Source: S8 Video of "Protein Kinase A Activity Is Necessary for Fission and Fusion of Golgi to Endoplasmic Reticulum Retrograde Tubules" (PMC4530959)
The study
The authors ask whether protein kinase A (PKA) activity regulates transport from the Golgi back to the endoplasmic reticulum (ER) in cultured mammalian cells. They use brefeldin A (BFA), a fungal metabolite already known to send Golgi proteins to the ER by way of membrane tubules, and combine it with PKA inhibitors.

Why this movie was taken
It is part of the live imaging of fluorescently tagged Golgi proteins during drug treatment. An NRK cell (rat kidney fibroblast line) transiently expresses GalT-YFP, the transmembrane domain of a Golgi enzyme fused to YFP, which marks Golgi membrane (white on dark). The cell is held at 37°C in 5 µg/ml BFA plus 30 µM H-89, a PKA inhibitor that can also affect other kinases. Single panel, fluorescence microscopy. The printed clock (min:s after treatment began) runs from 44:00 to 54:44, about 7 s per frame if evenly spaced. Scale bar 5 µm.

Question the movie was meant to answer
With both drugs present, how do the GalT-YFP-labelled membranes change in shape, position and extent over this period, if at all?

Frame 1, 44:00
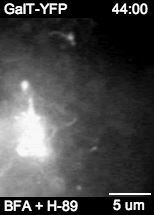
The Golgi of this NRK cell is a stack of cisternae beside the nucleus whose enzymes stay put through a balance of forward traffic and retrieval to the ER. That balance needs Arf1, a small GTPase that recruits the COPI coat. In earlier work, BFA blocked the exchange factor that activates Arf1, so COPI fell off and the Golgi tubulated and then fused with the ER [PMC4213061]; in HeLa cells GalT formed tubules by 10 minutes and was mostly ER-like by 30 [PMC4077589]. The movie asks whether that route still runs when H-89 inhibits PKA, and possibly other kinases.

At 44 minutes, the Golgi has not emptied: GalT-YFP remains concentrated in a compact mass about 5 µm long, so bright that it saturates and hides any internal structure. Tubulation has not been abolished, because a tapering process points from the mass toward a bright globule, with a faint arch probably joining the two, and a thin, curved tubule reaches toward the periphery. Small fragments, two with tails, lie farther out. The faint haze through the cytoplasm may be enzyme already in the ER, or out-of-focus light. A companion cell given BFA alone had lost most of its compact GalT-YFP by about 16 minutes, so delivery to the ER looks slowed here, perhaps at tubule scission or fusion, though one frame of one cell cannot establish this.

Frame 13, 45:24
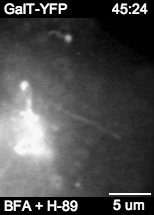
The Golgi is still making tubules under both drugs, but they turn over without draining it. The curved tubule beside the mass separates at its thin middle into two pieces by 44:14. Its outer piece is gone by 44:28 and the inner one shortens to a lasting spot, which fits scission, though fusion with the ER or a shift out of focus could also remove membrane from view. A short tailed fragment farther out tells a similar story: it reaches outward by 44:14, draws back by 44:28 and has nearly faded by 45:10, so some free carriers may still be absorbed by the ER.

By 44:42 a tubule about 10 µm long runs toward the periphery. Much of its shaft is already faintly traceable at 44:35, so it may have risen into focus as well as grown, and its growth speed cannot be read. From 44:49 its tip draws back about 2 µm by 45:24, more than half of that in the first 7 s, as the shaft straightens. Membrane tension pulling against a weakened hold at the tip would explain this. The shaft persists without visibly emptying into the ER.

The mass keeps its shape and most of its saturation; small dim gaps could reflect slight loss or focus change. Tubule growth therefore probably persists, making a later step such as scission or productive fusion a more likely, but unproven, bottleneck.

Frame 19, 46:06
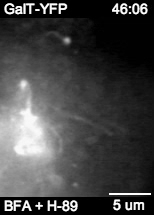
The Golgi membrane keeps making tubules that grow quickly and retract slowly, rather than delivering their contents to the ER in one visible burst. From the lasting spot beside the mass, a tubule curves out by 45:31 and advances about 4 µm by 45:38, near 0.6 µm/s. Its tip then withdraws almost 3 µm by 46:06, at about 0.1 µm/s, while the shaft bows. The fast phase probably reflects kinesin-driven pulling along a microtubule; the slow recoil could follow motor detachment, with membrane tension drawing the tube back. The spot therefore still supports tubule growth and may be a base attached to the Golgi, not just a scission remnant.

The long tubule also shortens slightly, and at 46:06 a fainter strand extends past its tip, either a branch or a second tubule. The arch to the globule is now clearer, supporting continuity. The mass and globule have dimmed modestly, so slow enzyme loss is possible, but bleaching or focus drift could explain it.

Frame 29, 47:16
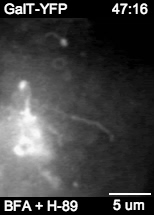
The Golgi is still extending tubules that fail to end in a visible discharge into the ER. The long tubule advances about 3–4 µm between 46:06 and 46:27, bending toward the periphery, then draws back. By 46:55 its end has curled into a hook, and at 47:16 it ends near where it began. The hook suggests that the tip lost its motor pull or anchor and went slack. Had it fused productively with the ER, the tubule should have emptied, yet its shaft remains labelled.

The shorter tubule beside the mass also persists, kinking at 46:27, smoothing into a curve by 47:02 and kinking again at 47:16, so it too bends and slackens without draining. Below the mass, a diffuse patch becomes an elongated process pointing toward it, probably another tubular element. A faint ring about 1.5 µm across also sharpens in the cytoplasm; it could be a swollen compartment or a looped tubule.

The mass keeps its outline but has lost more saturation, so a gap seen earlier is clearer. That fits slow enzyme leakage, loosening membrane, bleaching or focus drift. The arch to the globule is still traceable, which supports continuity between them.

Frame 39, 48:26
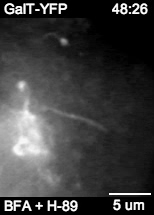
The Golgi membrane is still being remodelled under both drugs without a visible rush of enzyme into the ER. The long tubule loses its hook and becomes nearly straight by 48:05 with its tip close to where it was; by 48:26 the visible tip has drawn back about 1 µm. Straightening first and shortening later suggests that membrane tension took up the slack while the tip was still held, perhaps by a motor or ER contact, before that hold weakened. The shaft stays labelled, so it has not drained.

The shorter tubule beside the mass is active too. It is still about 2.5 µm long with a bent end at 47:44, but by 47:58 a strand over 4 µm long lies along the mass's flank and reaches toward its lower corner. This is probably the same tubule, swung inward and extended by roughly 2 µm in 14 s. It then shortens by 48:19 and is barely visible by 48:26, so growth is again followed by recoil, although focus could exaggerate both.

The mass keeps its outline and dims further, and the cytoplasmic ring fades. The detached peripheral fragment does not dim between 47:44 and 48:26, which makes bleaching an unlikely cause; the last frame is softer, so focus drift is the simplest one, though slow leakage remains possible.

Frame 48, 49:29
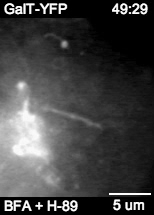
The long Golgi tubule goes through another cycle of extension and recoil without emptying. From 48:26 to 48:54 its tip advances about 2 µm along a curved path. It then retreats about 2.5 µm by 49:29, leaving a shorter, straighter, still labelled shaft. Both phases average roughly 0.07 µm/s, far slower than the 0.6 µm/s burst of the shorter tubule. Probably motors are pulling against membrane tension, or the tip is riding a growing microtubule or moving ER, until that hold gives way.

The elongated process below the mass is meanwhile becoming a rounded loop by 49:29. A tubule that loses its pull could curl or swell in this way, keeping its label instead of passing it to the ER; a tilt through the focal plane could look similar. The mass's lower corner tapers toward this loop, but a connection is uncertain. The flank strand is seen again from 48:33 to 48:47, then fades.

The mass is bright enough to saturate again and the cytoplasmic ring is back, so the dimming I offered as possible leakage was probably largely focus drift. The peripheral tailed fragment also persists undimmed, another labelled membrane not visibly absorbed by the ER.

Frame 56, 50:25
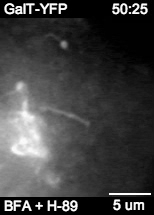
The Golgi membrane keeps exchanging one tubule's length for another without collapsing into the ER. The long tubule goes on recoiling but is running down: its tip draws back about 1 µm by 49:50, then only about 0.4 µm over the next 35 s. A mid-shaft swelling stays nearly in place, so membrane is being lost from the tip end rather than the whole tube sliding inward. Tension probably draws it back until remaining motors or contacts balance the pull. The shaft, about 6 µm long, remains labelled.

Meanwhile, the globule gains a thin strand by 50:18, running away from the peripheral side and still present at 50:25. If it is a new tubule, the globule is active donor membrane, although a strand moving into focus would look similar. The arch back to the mass remains traceable but weakens at times, so continuity is still likely.

The mass keeps its outline while its gap sharpens into a ring-like corner. It dims along with the globule, and the cytoplasmic ring fades too. The detached peripheral fragment does not dim over the same period, so bleaching is unlikely and focus drift explains the change at least as well as enzyme loss.

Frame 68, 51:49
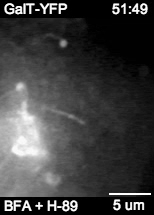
The Golgi still makes tubules under both drugs, but its established long one has almost stalled. Its tip holds until about 51:07, then creeps back roughly 0.5 µm by 51:49 while the mid-shaft swelling barely moves. Remaining motors or contacts probably nearly balance the retracting force. The shaft stays labelled, again arguing against productive fusion with the ER. Its inner end fades and never visibly reaches the mass, so my explanation of recoil by tension toward the Golgi needs caution: the tubule may be detached or joined out of focus.

A short, curved tubule about 2 µm long comes out beside the mass from 50:32–50:39 and is distinct at 50:53. By 51:07 it has shrunk to a bright spot near the earlier tubule's base, and that spot is faint by 51:28. Shortening to a spot favours retraction, although scission or a focus shift could contribute. The globule's strand can be followed farther out by 51:00, which fits outward growth of a real tubule, and the arch to the mass remains visible. The mass keeps its outline, so GalT-YFP is still concentrated in Golgi membrane nearly 52 minutes into treatment.

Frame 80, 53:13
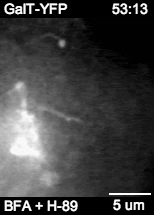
The Golgi still holds its enzyme nearly 53 minutes into treatment, and its long tubule is now slackening rather than growing. The tip stays put and slightly bulbous until about 52:17. By 52:45 the shaft kinks at its mid-shaft swelling, leaving an outer segment at a shallower angle at 53:13. Part of the roughly 0.5 µm inward shift is shared with the other membranes, so true shortening is small. Probably the outer segment lost some motor pull or tension while the swelling acted as a hinge. The shaft remains labelled, with no visible emptying into the ER.

Its inner end becomes traceable closer to the mass's neck from 52:31, making a Golgi attachment more plausible than at 51:49, though no join is resolved. The process reaching the globule is clearest at 52:31, strengthening that continuity.

The mass brightens until its ring-like gap fills in, while the loop-like membrane below blurs from about 52:31. Focus drift could do both, but the renewed saturation again argues against substantial enzyme loss.

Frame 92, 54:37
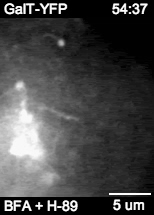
Nearly 55 minutes into treatment, the Golgi still holds its enzyme and remodels only at its edges. The long tubule's tip draws back by perhaps 0.2 µm once the drift shared with the peripheral fragment is allowed for. At 54:09 its shaft bends inward of the swelling, where a faint spur points back toward the mass. The spur is still hinted at by 54:23, and the shaft is nearly straight again by 54:37. A side branch or crossing membrane may have tugged the shaft briefly, but the tubule stays labelled throughout.

A thin strand becomes visible along the mass's peripheral flank from 54:23 to 54:37, possibly another tubule. At 54:09 a faint line also runs from the mass's lower corner toward the loop-like membrane, modestly supporting a link.

The mass fills to saturation again, probably through focus. Over these 11 minutes, tubules keep forming without emptying the Golgi, consistent with a block after tubule growth; without a BFA-only cell, the movie cannot assign that to PKA.

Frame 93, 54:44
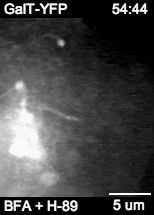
The Golgi reaches the end of the movie still holding its enzyme, with no new tubule growth or emptying in these last 7 s. The long tubule's tip has not moved measurably and its shaft and mid-shaft swelling stay labelled, so whatever force balance holds it is still in place. The mass saturates more fully while the long tubule and the globule's strand sharpen and the loop-like membrane below blurs. Such opposite changes at once point to a focus shift, not enzyme moving between them.

The globule's strand is now traceable well away from the mass, supporting a real, long-lived tubule. A thin curved line again runs from near the mass's lower corner toward the loop-like membrane, making a link there somewhat likelier. The flank strand I suggested as another tubule has nearly faded, so it remains uncertain.

At nearly 55 minutes, well past the usual BFA emptying time, tubules and Golgi persist together, though the cause remains unassigned.

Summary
The Golgi keeps its enzymes through a balance of forward traffic and retrieval that depends on Arf1 and its COPI coat. In other work, BFA strips the coat, membrane is drawn out as tubules, and fusion with the ER empties the Golgi [PMC4213061], with GalT mostly ER-like by 30 minutes in HeLa cells [PMC4077589]. With H-89 also present, this cell's Golgi is still a compact, saturated mass at 44:00 and remains one at 54:44.

Its edges stay active. By 44:42 a tubule about 10 µm long reaches toward the periphery, and by 45:38 a second has advanced at roughly 0.6 µm/s, a speed compatible with kinesin-1, which moved virions at 0.56–0.66 µm/s [PMC9659004]. The long tubule extends and recoils repeatedly, hooks by 46:55, re-extends by 48:54, then shortens to roughly 5 µm by 53:13 and nearly stalls. It stays labelled throughout. The globule near the mass, probably joined to it by an arch from the start, carries a thin strand from 50:18 to the end. No rush of enzyme into the ER is visible.

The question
The movie answers this clearly for shape and position, and partly for extent. GalT-YFP stays in a mass of similar outline beside the same globule (44:00, 49:29, 54:44), while thin tubules grow, bend and retract (44:42–46:06, 46:55, 49:29, 53:13). The small inward shift is largely shared by other membranes, so it is probably drift. The mass dims until about 48:30 and then brightens again, so focus explains much of the change. A detached fragment holds its signal from 47:44, arguing against strong bleaching, and the cytoplasmic haze does not rise as it should if the Golgi were emptying. Slow loss cannot be excluded, because saturation hides moderate changes and anything lost before 44 minutes is unseen.

In the companion BFA-only cell, tubules also grow and retract, but the bright Golgi area falls by about three quarters by 16 minutes while the surrounding haze rises. What differs here is therefore retention, not tubulation. Another companion cell, given BFA and the PKA inhibitor peptide myr-PKI-A, still has saturated Golgi membrane at 15 minutes, which supports a role for PKA. Single cells at different times, and H-89's other targets, leave this suggestive. The held step could be tubule scission, fusion with the ER, or both.

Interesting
1. One tubule advanced near 0.6 µm/s and withdrew near 0.1 µm/s, yet the long tubule's cycle at 48:26–49:29 ran at about 0.07 µm/s both ways. Motor pulling against membrane tension could explain the burst, and a tip riding a growing microtubule or moving ER the slow cycle. I am fairly sure of the speeds, unsure of the causes. Imaging tubules with labelled microtubules and ER, with and without kinesin-1 inhibition, would test it.

2. The long tubule keeps a mid-shaft swelling that stays nearly in place while the tip retracts, and the shaft kinks there at 52:45–53:13. It could be an ER contact, a microtubule crossing or a branch point. I am fairly sure it persists, unsure what it is. Two-colour super-resolution imaging with an ER marker, or correlative electron microscopy, could tell.

3. Some labelled membrane rounds up instead of vanishing. A peripheral fragment, tailed from 44:00, is a rounded body by 45:24 and keeps its label to 54:44, and the process below the mass becomes a loop by 49:29. Yet a smaller tailed fragment nearly fades by 45:10, so delivery to the ER may not be wholly blocked. I am moderately sure of the rounding, unsure whether the fading is fusion or focus. An ER marker in a second colour, then washing out H-89, would test both.

